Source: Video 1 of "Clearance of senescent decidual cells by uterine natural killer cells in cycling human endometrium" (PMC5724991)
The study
The authors culture primary stromal cells from human endometrial biopsies, differentiate them into decidual cells (decidualization) with 8-bromo-cAMP and the progestin MPA, and examine senescence in these cultures and how uNK cells interact with them.

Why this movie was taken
It is the live view of the co-culture experiments. Stromal cells decidualized for 8 days are filmed with uNK cells, which were isolated from endometrial biopsies by CD56 magnetic sorting. In the co-culture methods, uNK cells are added at half the stromal seeding density, in medium without IL-15. No inhibitor is mentioned. Single greyscale panel; no fluorescent marker or senescence stain is described, and no label says which cell is which or which are senescent. The imaging mode is not stated. Scale bar 20 µm. The printed clock runs from 00:00 to 07:32 (caption: hours). The caption says 1 frame per 10 min, which does not fit the clock and the roughly 408 distinct frames (about 1.1 min each), so the interval is unsure.

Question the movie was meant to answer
How do uNK cells and decidualized stromal cells behave when cultured together, and does either change over time?

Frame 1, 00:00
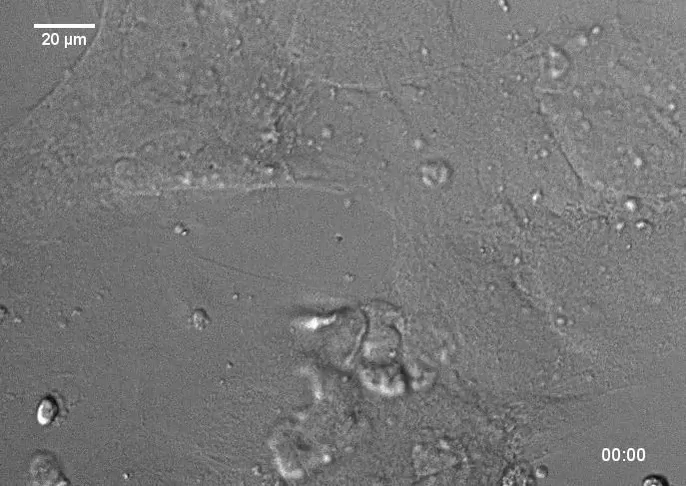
The endometrial stroma remodels itself for pregnancy by decidualization, in which cAMP and progestin signalling turn fibroblast-like stromal cells into large secretory decidual cells. Some cells in these cultures instead become senescent. In other work, decidual cells secrete IL-15 and other factors that recruit and activate uNK cells, which can eliminate senescent decidual cells by releasing perforin and granzymes (PMC8251835). Because no IL-15 was added here, any such support must come from the stromal cells. The film asks whether uNK cells merely touch decidual cells or change them, and whether all partners are treated alike.

At the start, the decidual cells are well attached but do not cover the whole field. They are spread thin, with granular, organelle-rich cytoplasm, some extending over 100 µm. Below the free margin of the upper stromal cell lies a nearly smooth gap, cell-free or covered only by very thin cytoplasm. Several thick bodies roughly 10–20 µm across press together beside it near the centre. They are irregular and merge with granular stroma, so they are more likely thick or partly rounded stromal lobes than uNK cells, though some could be either. A compact, smooth, egg-shaped cell about 10 by 8 µm, alone at the lower left, is a better lymphocyte candidate. One frame cannot show motility, killing or senescence.

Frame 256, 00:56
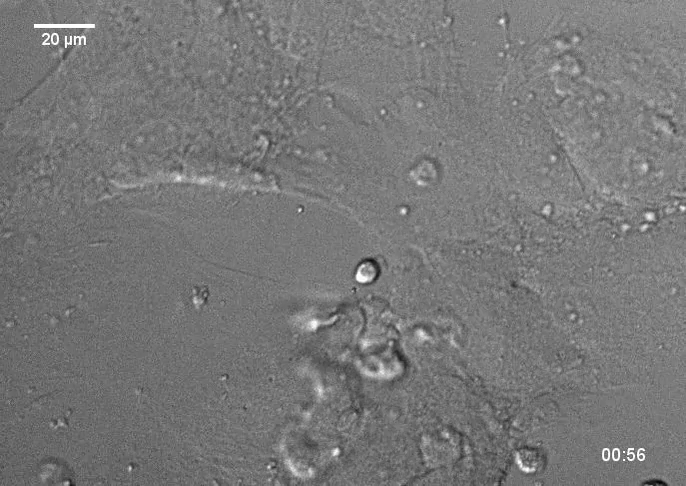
A small lymphocyte-sized cell, perhaps a uNK cell, crosses the smooth stromal gap and comes to rest near its far margin, but it is probably carried there rather than searching. The egg-shaped cell, about 10 by 8 µm, follows a curved path of over 100 µm at roughly 3–7 µm/min, fastest around 00:21–00:28, and slows from 00:35. It keeps its outline and only turns or tilts. Free spheres 2–3 µm wide travel the same way; one covers about 60 µm in 5 min along nearly the same curve, faster than the cell, and some end up near it. Debris cannot crawl, so a medium current or a slope probably moves loose material here, although crawling could add to it. The cell still wanders about 10 µm between 00:42 and 00:49 before settling just short of the central cluster, beside a thin stromal margin. Weak adhesion or simple lodging could hold it; arrest alone does not show a synapse or killing.

The central cluster barely travels, though its lower lobe reshapes, which fits thick stromal lobes. The upper stromal cell slowly bows its edge, probably by actomyosin tension. No spread stromal cell visibly rounds up or lyses.

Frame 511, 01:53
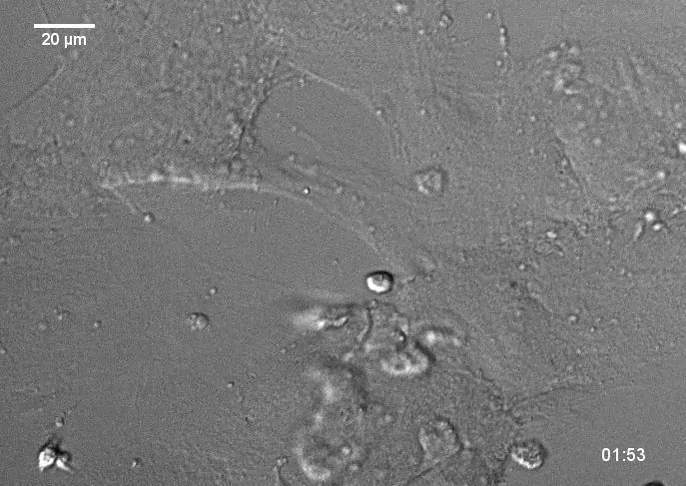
The decidual layer is now remodelling under its own tension, opening a second gap beside the one present from the start. The upper stromal cell loses thin cytoplasm behind its bowed margin: a clearing is faint around 01:15–01:25, distinct by 01:34 and still open at 01:53, roughly 40 µm across. Its granular cytoplasm draws back to a concave edge, while thin arcs and strands still span the gap, and the bowed margin becomes a bridge between the two spaces. That pattern fits actomyosin pulling membrane inward between persisting adhesions, or two overlapping cells parting. It is local retraction, not lysis.

The presumed uNK cell remains at the tip of that margin, where it has now stayed for over an hour. It shifts only about 5 µm, mostly after 01:34, and turns or tilts while keeping its egg-like outline. It may be loosely adherent or merely resting there; nothing here shows whether it is active. The clearing opens tens of micrometres away, so contact-dependent killing is a poor explanation, though secreted signals cannot be excluded.

A compact, irregular body appears at the lower-left edge between 01:43 and 01:53, possibly another lymphocyte. The central cluster persists, its lower lobe still reshaping.

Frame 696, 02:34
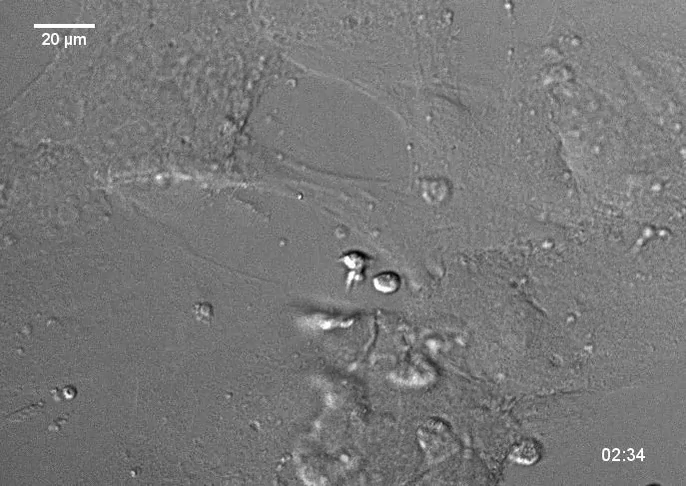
A second presumed lymphocyte crosses the stromal gap and stops beside the first, again probably delivered with loose material. It is the irregular body that appeared earlier at the edge. It covers roughly 105 µm at about 5 µm/min until 02:13, then slows, and stays put from 02:20. Its star-like outline, with two prongs and side spikes, hardly changes: the prongs point ahead at first and swing behind later, so they are not trailing uropod or retraction fibres but parts of a stiff body that turns as it goes. A faint, out-of-focus ring, apparently above the surface, drifts close to it along nearly the same route, roughly 100 µm at about 7 µm/min. Medium flow explains both most simply, though some crawling is possible. The newcomer passes a small granular body without pausing, so not every contact stops it. Its stiff, spiky form leaves its identity and health open.

The resident turns as the newcomer arrives; they lie almost touching at 02:27 and are slightly apart by 02:34, which suggests loose contact. Both stop where the gap narrows beside this stromal margin, so lodging could explain the pairing as well as a local signal.

The decidual clearing is slightly wider, with strands along its lower border, so tension-driven retraction probably continues. No spread stromal cell visibly rounds up or lyses.

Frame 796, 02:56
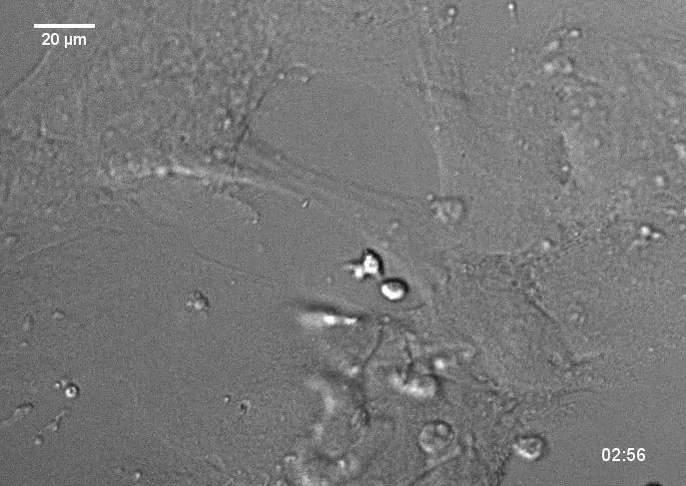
The two presumed lymphocytes stay paired at the stromal margin, which fits loose retention there. Over 22 min each moves only about 3–5 µm. The newcomer turns as one piece, its projections swinging round most clearly between 02:52 and 02:56 with little change in its outline, and it ends almost touching the smoother resident. Turning without deforming does not show active actin or sampling; a weakly held body rocked from outside would look the same. Because they face each other as much as the stroma, lymphocyte–lymphocyte contact could hold them as well as a stromal ligand; neither a synapse nor killing can be inferred.

The decidual clearing keeps widening, by roughly 10 µm to about 60 µm, as its far border recedes and strands along the lower border draw into a tauter band. A rounded granular body on that border shifts about 6 µm at a steady 0.3 µm/min, far slower than the free material in the gap, so it is probably carried by the retracting stroma. This strengthens the tension explanation. No spread stromal cell visibly lyses.

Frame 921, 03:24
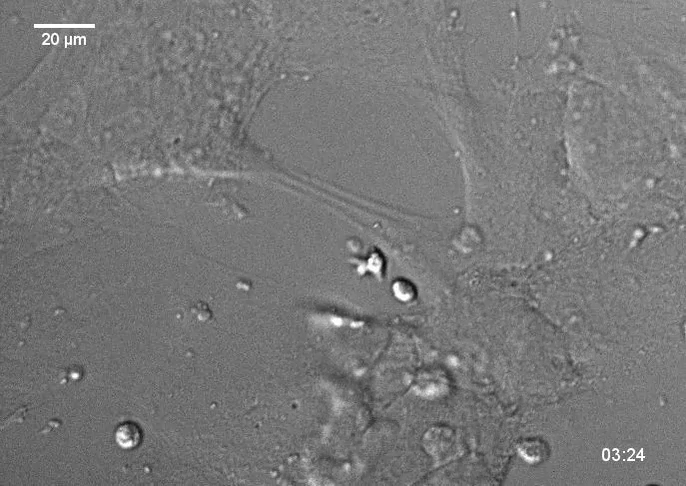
The decidual layer keeps retracting under tension while the presumed uNK pair stays at its margin, so the two processes continue side by side without visible cause and effect. The clearing widens from about 60 to 70 µm as its far border becomes a sharper arc and its lower strands draw into a straighter bundle, as expected when load gathers on a few remaining attachments. The granular body on that border moves about 12 µm, slightly faster than before but still at a pace that fits being carried by stroma.

The paired cells separate by a few micrometres: the resident turns and shifts, and the newcomer rotates with its projections otherwise unchanged. Their contact therefore looks loose, which weakens the idea that they hold each other in place.

Passive transport along the gap is plain here: a tiny paired granule, far too small to be a lymphocyte, travels about 57 µm at roughly 8 µm/min from the lower left between 03:10 and 03:17, then slows and lodges near a small granular body, and another small body drifts up to the newcomer. A round, granular cell about 9 µm across appears near the lower-left edge between 03:15 and 03:19 and moves the same way until about 03:22. It could be a third lymphocyte, but its movement does not show crawling. The central cluster's lower lobe broadens in place; no spread stromal cell visibly lyses.

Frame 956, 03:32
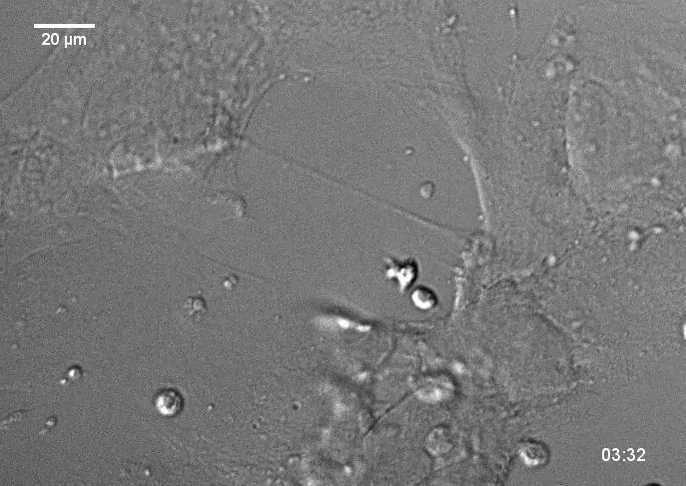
The stromal bridge beside the lymphocytes fails mechanically: its slow stretching ends in a sudden recoil that joins the new clearing to the older gap. It holds until 03:30, its strands drawing thinner and straighter. By 03:32 a single thread spans the opening, the upper stromal cell has drawn back about 14 µm, and the opposite sheet has gathered into a crumpled edge. This fits stored actomyosin tension released when adhesions or strands give way. Both stromal bodies stay spread, so it is not lysis.

The lymphocyte pair shifts roughly 7–10 µm toward the recoiling sheet, mostly in that same step, and closes up again. They were probably dragged through attachment to it or by the fluid it displaced. Because they lay beside the part that failed, a local effect on adhesion is harder to dismiss than I said earlier, but tension alone suffices.

The granular round cell to the lower left advances about 17 µm at roughly 2 µm/min, slower than the free granules that drifted along the same gap a few minutes earlier, so its movement alone says little about whether it is alive or crawling. A small body beside the newcomer leaves in a quick jump around 03:27–03:29, probably drifting.

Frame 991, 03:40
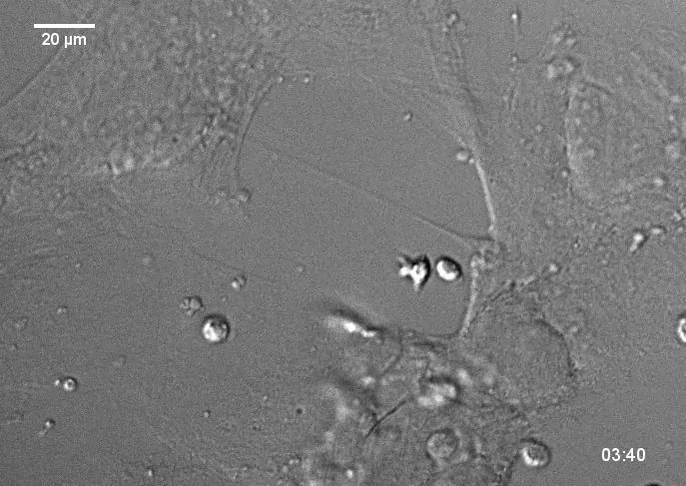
After the recoil, the decidual sheets settle into new, lower-tension shapes. The upper stromal cell's ruffled edge fades and flattens, leaving fine retraction fibres. The opposite sheet smooths from a crumpled edge into a concave arc and draws back only about 3 µm. The last thread persists but is faint and curves near its far attachment, so it probably carries little load. Both stromal bodies stay spread, with no visible lysis.

The resident lymphocyte swings about 12 µm around the newcomer toward the sheet, roughly half of it in the first minute, while the newcomer shifts 4–5 µm and keeps its projections. Because the resident outpaces the sheet, simple towing does not explain it fully. It keeps its egg-like outline, so rolling in displaced fluid or on a residual tether is at least as likely as crawling.

The granular round cell pauses until about 03:34, then covers roughly 30 µm toward the stromal gap at about 5–6 µm/min while nearby small bodies barely move. Those neighbours had partly drifted in and lodged, so their stillness does not exclude a current, and a free body inside the clearing also drifts along its far margin. A third lymphocyte carried by the medium fits, though crawling is not ruled out.

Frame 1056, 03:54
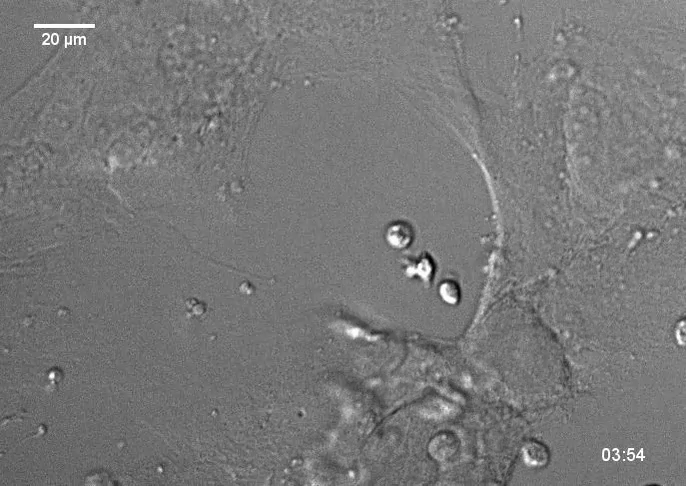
The third presumed lymphocyte reaches the pair, so three such cells now gather beside the same stromal margin. It travels about 80 µm into the clearing, peaking near 12 µm/min around 03:45–03:47, then slows and curves toward the newcomer, ending only a few micrometres away. NK cells elsewhere average about 3 µm/min even in directed migration (PMC4170134), and the cell stays round throughout. It passes a small body without shifting it, but that body had drifted in earlier and lodged, so it is no test of a current. Other tiny bodies cross the clearing in the same direction, one at a similar pace if I follow it correctly. Rolling in a medium current therefore explains the approach more simply than homing, though resting blood NK cells also stay round while migrating (PMC3945532), so crawling is not excluded.

The resident swings about 8 µm around the newcomer, mainly at 03:44–03:47, just as the third cell moves fastest and while the stromal edge is still. That timing fits a shared current better than towing by stroma.

The last stromal thread disappears between 03:51 and 03:54. In that step, the knob where it was anchored flattens, two scalloped edges merge into one arc, and the opposite stromal cell and central cluster reshape slightly. The thread therefore probably carried more load than I suggested. The lymphocytes barely follow, so they are not firmly tethered to that edge. Both stromal bodies stay spread, without visible lysis.

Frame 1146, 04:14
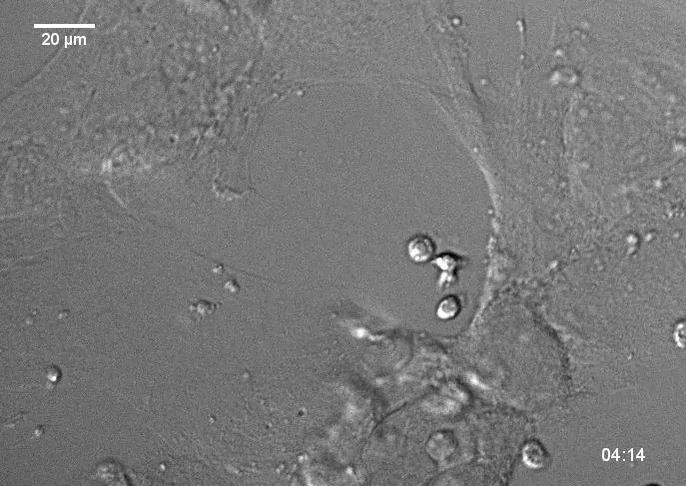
The presumed uNK cells exchange contact partners: the third cell docks onto the newcomer, and the resident then moves away. By 03:58 the third cell has advanced about 5 µm to touch the newcomer. Between 03:58 and 04:04 the resident moves roughly 7 µm toward the lower stromal margin, stopping short of it, while the newcomer turns about a quarter turn with its outline unchanged. The third cell and newcomer then stay close, ending about 8 µm from where each began, which suggests weak adhesion. Because the stromal edge barely moves, towing by stroma is a poor explanation. The newcomer's turn as a stiff body, with the round cell now against it, fits a push from the arriving cell or fluid motion; crawling cannot be told apart from this.

The decidual sheets hold their shape. The bright, taut margin beside the lymphocytes becomes fainter and more granular, probably because it relaxes and flattens. On the far side of the clearing, a small granular body gives way to a curved ruffled edge, possibly the start of stromal re-spreading, although focus could contribute. No spread stromal cell visibly lyses.

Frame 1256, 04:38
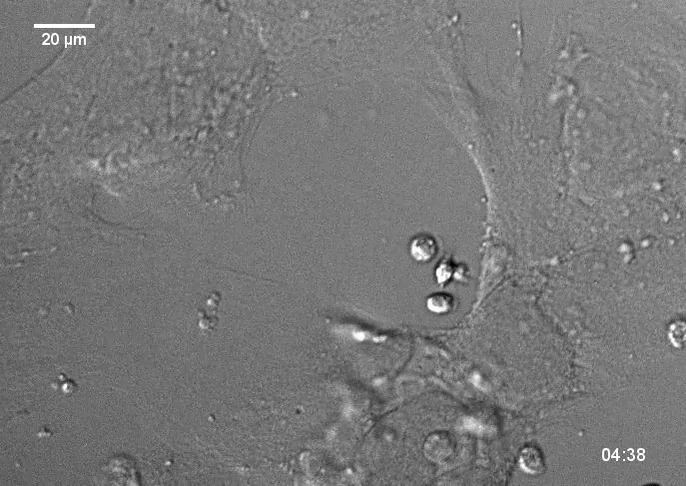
The three presumed uNK cells stay grouped at the stromal margin, turning and shifting around one another rather than leaving or spreading onto the stroma. The round third cell moves hardly at all. The newcomer holds its position until 04:26, then rotates so that its prongs swing from the resident toward the nearby stromal edge by 04:34, while its contact with the third cell loosens. The resident shifts about 5 µm back and forth and turns its long axis parallel to the lower margin, mostly after 04:30. Both keep their outlines through these turns, so rotation of weakly attached bodies explains them without active cortical actin, which the film cannot exclude. Proximity has now lasted long enough for soluble exchange, but no stable stromal synapse is apparent.

The decidual clearing stays open, its nearest side advancing perhaps 2–3 µm at most, so it is not clearly closing. In the far stromal sheet, a short edge lengthens into a curved margin, suggesting a fold or new local retraction. A thick lobe in the central cluster shifts or reshapes over roughly 9 µm after 04:34, so the cluster remains active. No spread stromal cell visibly lyses.

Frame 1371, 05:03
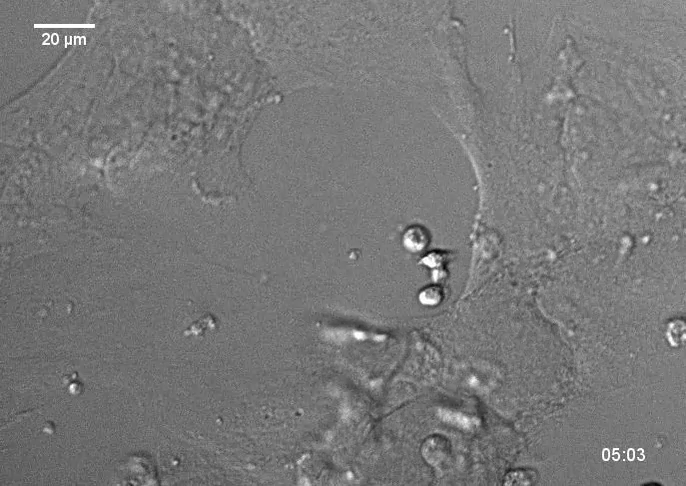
The three presumed uNK cells draw into a short chain, renewing contact with one another rather than docking on the stroma. The newcomer keeps its projections toward the stromal margin until about 04:46, then swings them toward the resident by 04:51. It still bridges to the resident at 05:03, while the resident tilts and becomes more compact. The third cell stays close to the newcomer's other side. Persistence over about 12 min suggests loose adhesion, renewed after the partner changes, but neither signalling nor a synapse can be inferred.

The trio shifts about 3–4 µm into the clearing, and the adjoining stromal margin advances roughly 3–5 µm the same way while a thick stromal ridge nearby stays put. Re-spreading of the decidual edge, possibly nudging weakly attached lymphocytes, would explain this, making partial closure more likely than I suggested, although the clearing remains wide. A curved line in the far stromal sheet fades by about 04:51, favouring a transient fold over lasting retraction. No spread stromal cell visibly lyses.

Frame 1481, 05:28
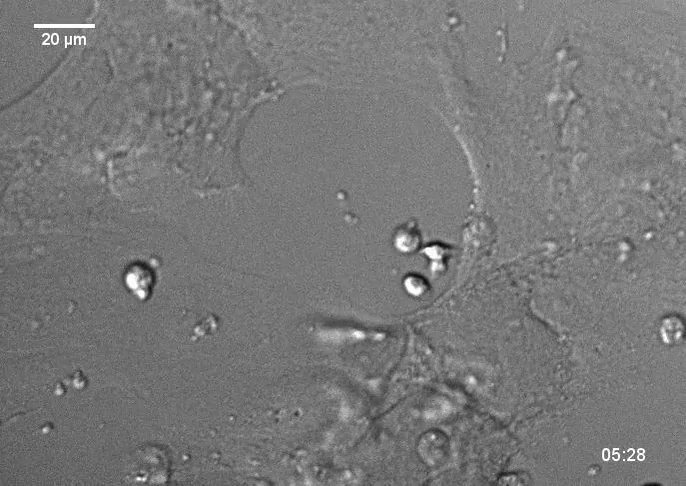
The local gathering may be gaining more material: a fourth compact body, probably another lymphocyte, enters from the left edge around 05:12 and heads toward the stromal clearing. This lobed cell, roughly 10 by 13 µm, travels mostly at about 2–5 µm/min until 05:25, then covers about 20 µm by 05:28. Its small knob lies to the side of its path by 05:28, having swung around the body along with a second tiny bead, so the knob is not a trailing uropod; the whole body rocks or rolls. Small free bodies also drift into the clearing and along the group, so passive transport explains its path at least as well as crawling, and homing is only a guess.

The trio's chain breaks, supporting loose adhesion. The resident swings about 10 µm away from the stromal margin between 05:08 and 05:16 and partly returns, while the newcomer rotates away from the third cell, then renews that contact by 05:20. No stable stromal synapse is apparent.

The adjoining decidual margin advances a few micrometres into the clearing, and the ruffled edge opposite smooths out, consistent with slow re-spreading. The central cluster's thick lobe becomes more diffuse, perhaps flattening. No spread stromal cell visibly lyses.

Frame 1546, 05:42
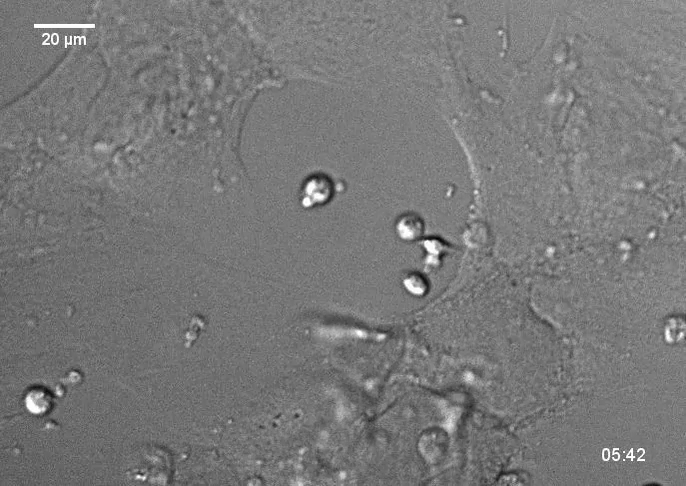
The fourth presumed uNK cell follows the third cell's route into the decidual clearing, moving alongside debris, which favours passive transport over homing. It covers about 65 µm, fastest at roughly 7–9 µm/min between 05:31 and 05:35, then nearly stops by 05:42, still about 30 µm from the trio. Two much smaller free bodies in the clearing also move some 35 µm toward the same stromal margin, mostly before 05:34. A local medium current could carry them all. The cell's knob and its attached bead keep their places on it as the body tilts, as expected of rolling; crawling remains possible.

A fifth round cell, about 9 µm across, appears near the lower-left edge between 05:35 and 05:38 and settles beside small adherent bodies; its identity is open.

The trio stays together: the third cell shifts about 4–5 µm, while the resident only turns slightly, which fits loose adhesion. The clearing holds its width, though the central cluster's ridge reshapes by 05:31. No spread stromal cell visibly lyses.

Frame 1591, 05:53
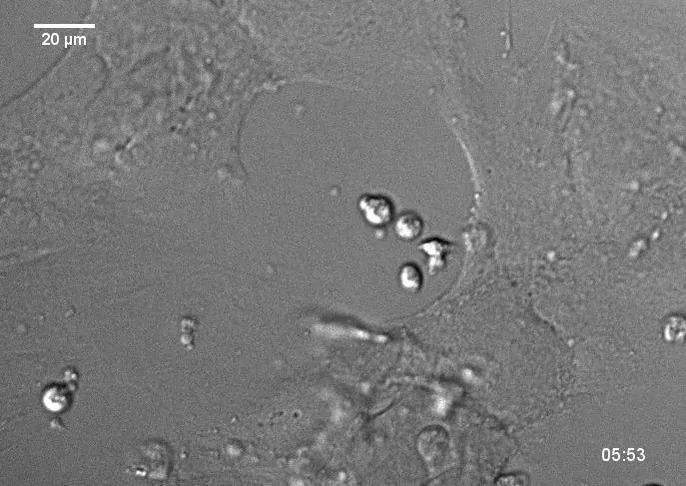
The fourth presumed uNK cell joins the trio, so four such cells now form an arc beside the stromal margin. It had only paused: it covers about 21 µm in steps, mostly before 05:50, and settles against the third cell by 05:51. A lobe on its surface and a small body at its front turn together by about a quarter turn, so the whole cell rotates as one weakly attached piece. Rolling explains this better than crawling, which would not be expected to carry both around rigidly. A tiny free body also moves toward the group late in the interval, though on a different arc, so any current is not uniform. Contact probably helps stop the cell.

The resident moves about 5 µm to touch the newcomer by 05:50, then turns and loosens, while the newcomer and third cell hardly move. This renews loose lymphocyte contacts, with no stable stromal synapse apparent. The fifth cell shifts about 6 µm toward its small neighbours, its identity still open.

The decidual clearing holds its width, and no spread stromal cell visibly lyses.

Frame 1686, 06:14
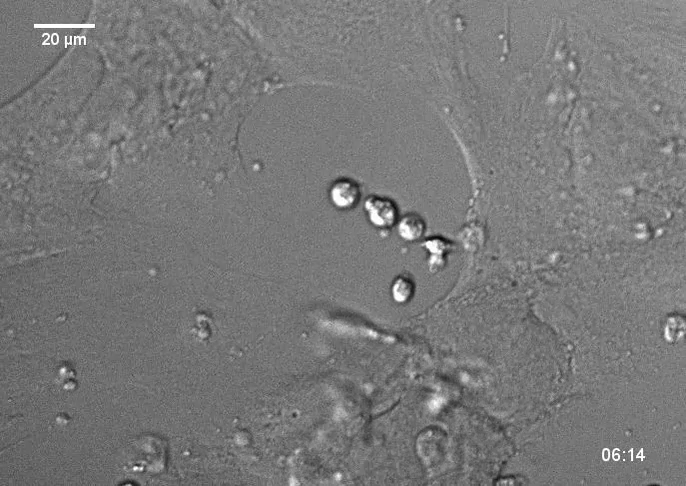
The gathering gains another cell: the fifth round cell leaves its small neighbours and joins the end of the lymphocyte arc. Its size and granular look make it probably another lymphocyte, but it may simply have been carried. It creeps until about 05:57, accelerates to roughly 9–10 µm/min by 06:04–06:10, then slows, travelling about 120 µm and ending within a few micrometres of the fourth cell. It stays round with no visible leading edge, moves far faster than NK cells average elsewhere, about 3 µm/min in directed migration (PMC4170134), and is the third cell to follow this route. Rolling along a recurrent current therefore fits better than homing, although its late turn toward the group leaves some role for a local cue. It brushes a small granular body around 06:04 without stopping.

The fourth, third and newcomer barely move, while the resident rocks and then draws about 5 µm away after 06:10, so contacts remain loose and selective. The clearing holds its width, and no spread stromal cell visibly lyses despite the growing group.

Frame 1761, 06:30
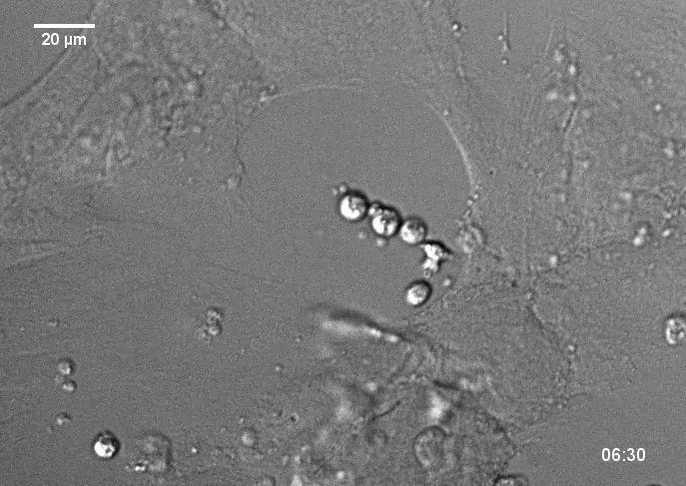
The gathered lymphocytes, probably uNK cells, tighten into a connected chain while debris collects against it, more evidence of passive delivery. The fifth cell shifts about 5 µm and touches the fourth by 06:16, and both then settle. Several tiny free bodies, far too small to be lymphocytes, also approach from the same side at up to about 5 µm/min, and by 06:30 at least two sit against the fifth cell. Debris cannot chemotax, so a local flow or slope that carries loose material into the clearing may also explain the round cells' arrivals. Loose adhesion would then hold them.

The resident behaves differently: its long axis turns repeatedly and it moves about 5 µm, ending close to the newcomer's projection and the stromal margin. Its outline does not deform, so this could be rocking of a weakly held cell as easily as active sampling. A sixth round cell enters at the lower left, moves about 11 µm between 06:16 and 06:20, then stops. The clearing holds its width, and no spread stromal cell visibly lyses.

